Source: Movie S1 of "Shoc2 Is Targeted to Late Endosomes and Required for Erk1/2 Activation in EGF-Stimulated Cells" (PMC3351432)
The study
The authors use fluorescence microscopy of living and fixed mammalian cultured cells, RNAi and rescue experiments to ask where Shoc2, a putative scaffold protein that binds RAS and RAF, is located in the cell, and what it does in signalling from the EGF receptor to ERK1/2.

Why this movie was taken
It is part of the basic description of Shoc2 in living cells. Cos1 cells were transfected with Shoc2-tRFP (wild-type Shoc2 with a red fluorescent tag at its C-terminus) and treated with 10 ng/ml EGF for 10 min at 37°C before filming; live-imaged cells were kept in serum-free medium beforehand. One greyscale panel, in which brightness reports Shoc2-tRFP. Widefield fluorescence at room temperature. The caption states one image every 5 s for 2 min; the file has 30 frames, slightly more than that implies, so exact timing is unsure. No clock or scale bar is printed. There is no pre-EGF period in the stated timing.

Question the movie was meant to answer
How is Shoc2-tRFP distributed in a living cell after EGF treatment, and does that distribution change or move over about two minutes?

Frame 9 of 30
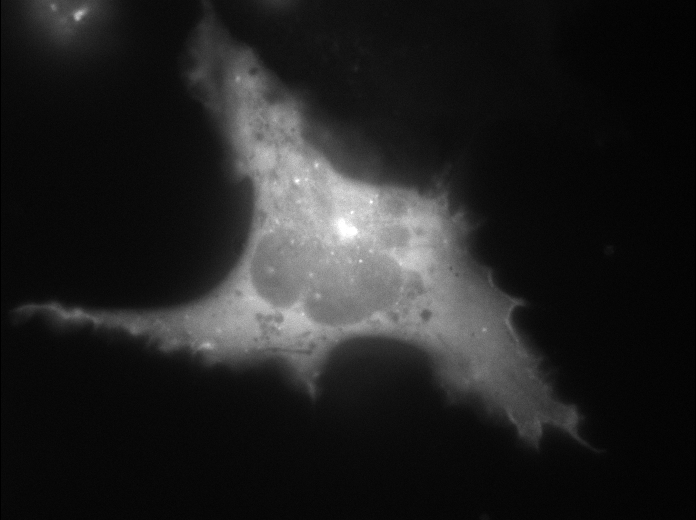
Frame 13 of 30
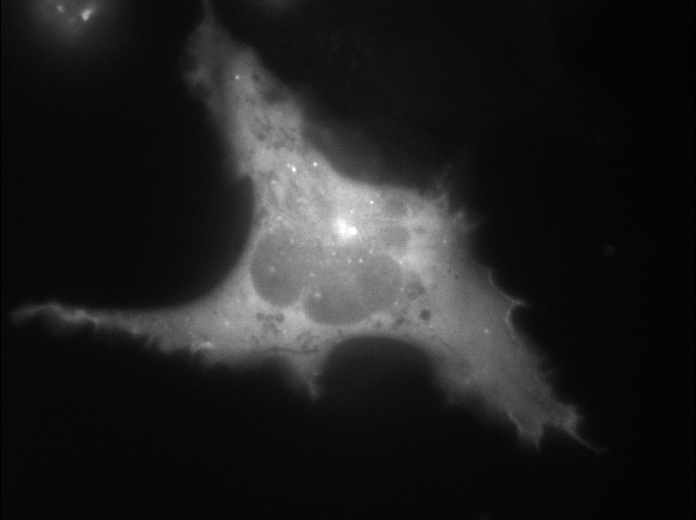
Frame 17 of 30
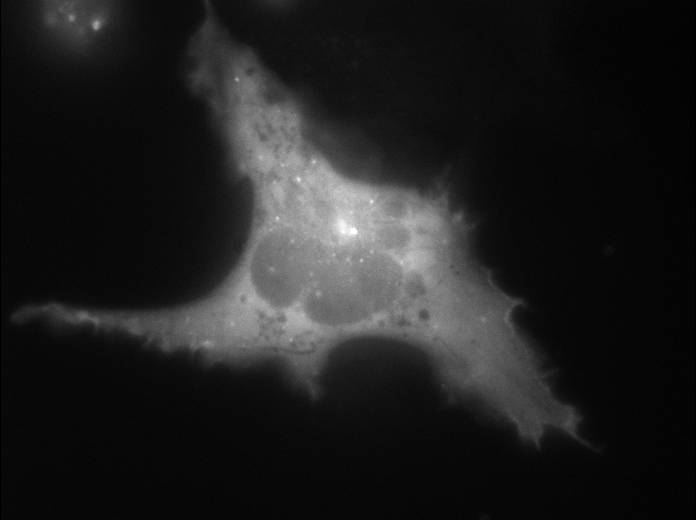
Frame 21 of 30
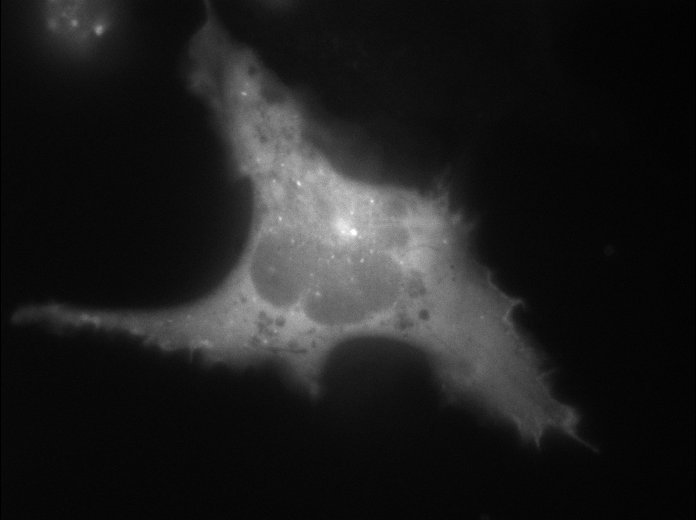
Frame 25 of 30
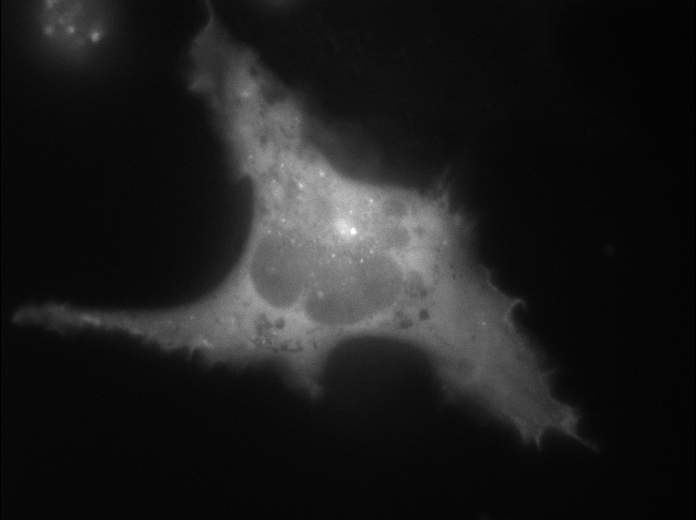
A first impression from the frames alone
One Shoc2 carrier goes over nearly the same path three times, at two inward speeds, and stops twice near the same inner point. The punctum makes a quick inward step around frames 8-9, returns outward over frames 10-12, then creeps inward over frames 13-18 and parks until about frame 25. By eye, the three passes lie almost on top of each other, cover about 0.3-0.4 of the smaller nuclear lobe's width, and the two inward legs end within a small fraction of that width of each other. The notes describe each leg but not the reuse of one path and one stopping place. Free diffusion or flow would rarely produce this. A single microtubule with a fixed obstacle, junction or tether at its inner end would do so (inference). The fast and slow inward legs on one path could be motor-driven transport versus pulling by a linked organelle (inference). Known from other work: late endosomes carry opposing motors and reverse.

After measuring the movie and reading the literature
Endosome shuttles in, out, in along one corridor
In one cell, one bright Shoc2-carrying spot, probably a late endosome, moved inward, outward and inward again along a narrow corridor and then sat still, but its routes and stopping points are close rather than identical, and the movie cannot tell a single track from a narrow channel.

No test for a microtubule, a motor or an organelle contact can be made in this movie, and one test that could be made went against the strong reading: steps like these, shut in a channel only 4 px wide, give a path as narrow in 13% of runs. What follows concerns one endosome, 1 of 8 puncta followed, in one cell.

After EGF, Shoc2 gathers on endosomes. The first reader thought the brightest one used a single path three times and halted twice at one inner point.

The shuttling is real. The punctum moves inward 13.9 px (frames 8-10), outward 14.8 px (10-12) and inward 18.2 px (12-18), then stays within about half a pixel until frame 23. These positions scatter 6.5 px along the corridor and 0.68 px across. Free random walks are seldom so narrow (P = 0.0003), or so elongated (P = 0.003), but the spot and window were chosen for looking striking, and over frames 1-18 its path is no straighter than chance (P = 0.47). Of seven other puncta, three also turn at least twice but none in so straight a corridor.

The claims of sameness fail. Spots injected into the same background are located to about 0.3 px per axis, yet the legs lie 0.8-1.7 px rms apart. The two halts are 3.5 px apart, a fifth of a leg; the second pass runs past the first halt, and that halt lasts one frame interval. Some offset may be local movement: texture shifts 3 px over frames 10-14, though not over 10-18. The spot also does not fade: it vanishes in frame 24, returns in 25 and is gone from 26, with focus and reference spots steady.

A dim punctum overlaps it in frames 11-12 and leaves by 13-14. Passing, shedding, brief linkage or, less likely, a swap cannot be separated.

The likeliest cause is ordinary two-way, stop-and-go microtubule transport (inference, about 65%), with confinement in a channel the main rival (about 20%). The source paper already calls movement in this film 'characteristic of microtubule-dependent endosome motility'; its Figs 1-3, 7 and 8 show stills and blots. Cargo reversing on the same track, endolysosomes pausing or reversing at microtubule intersections, reversals with only dynein and kinesin and endosomes changing speed and resting are all in print. Nothing is left as new beyond one Shoc2-labelled example. Movie S2, at 30 s intervals with a mutant, cannot test it. Fast imaging with labelled microtubules would.

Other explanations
1. Confinement in a channel between dark, dye-excluding organelles with active stirring: about 20%. For: channel null at half-width 2 px fits (13% and 31%); the final stop lies beside a dark area. Against: large steps with heading kept. The dark-area outline could not be segmented stably, so channel width is unmeasured.
2. Towing by or contact with another organelle: about 8%. For: a dim punctum overlaps the bright one in f11-12 near the outward turn-back and leaves as the inward leg starts. Against: unresolved at 2-3 px; it may cross in projection or be shed (bright-spot volume about 1,940 before, 1,540 after).
3. Swap of two spots at f12-14: about 4%. Against: about two-fold different brightness before and after; but at f12 the two-spot fit gives the outer component the larger amplitude (84 against 47), so a swap is not excluded there.
4. Unconfined diffusion: about 2% (uncorrected for selection).
5. Drift, cell movement or flow as the whole cause: about 1%.

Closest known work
NEAREST: PMC10645962 (passages opened): cargo slows, stops, turns and goes back, using opposite motors 'on the same track' or, less likely, another track; jams at intersections. Same: reversal and stalls. Differs: 50 Hz, label-free, no Shoc2. Left as new here: only that one Shoc2-tRFP punctum shows the pattern.
PMC5482975 (passages opened): endolysosomes pass, pause, switch or reverse at microtubule intersections (it cites Balint 2013, which I did not find). Differs: microtubules were imaged.
PMC10662051 (passages opened): dynein plus kinesin-3 on vesicles give runs, pauses and reversals. Differs: in vitro.
PMC3167862 (passages opened): Rab5 endosomes occasionally reverse, alternate runs and rests, and change speed. Differs: early endosomes.
Abstract only: PMC8316374 (ER tethering by SNX19), PMC9845747 (review of bidirectional endosomes), PMC3689688 (later Shoc2 work).

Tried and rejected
Lower left arm: no matching punctum. Dark-area centroid as landmark: segmentation jumped between regions, not used. Local texture shift f10-14 of -3 px (r 0.74) but f10-18 of -1 px and f10-20 of 0 px: inconsistent, not used to correct offsets. First fits ignored saturation and failed at f24, 26, 27; refits there returned broad background blobs. Automatic tracking broke the target at f8-9 and mislinks spots (it and the follower disagree on turn counts), so no frequency of reversals across the cell is claimed. The seven comparison puncta are a chosen sample, dimmer than the target except one, so 0 of 7 is weak. Unconfined null replaced as the main test by the channel null, which went against a track-only reading.

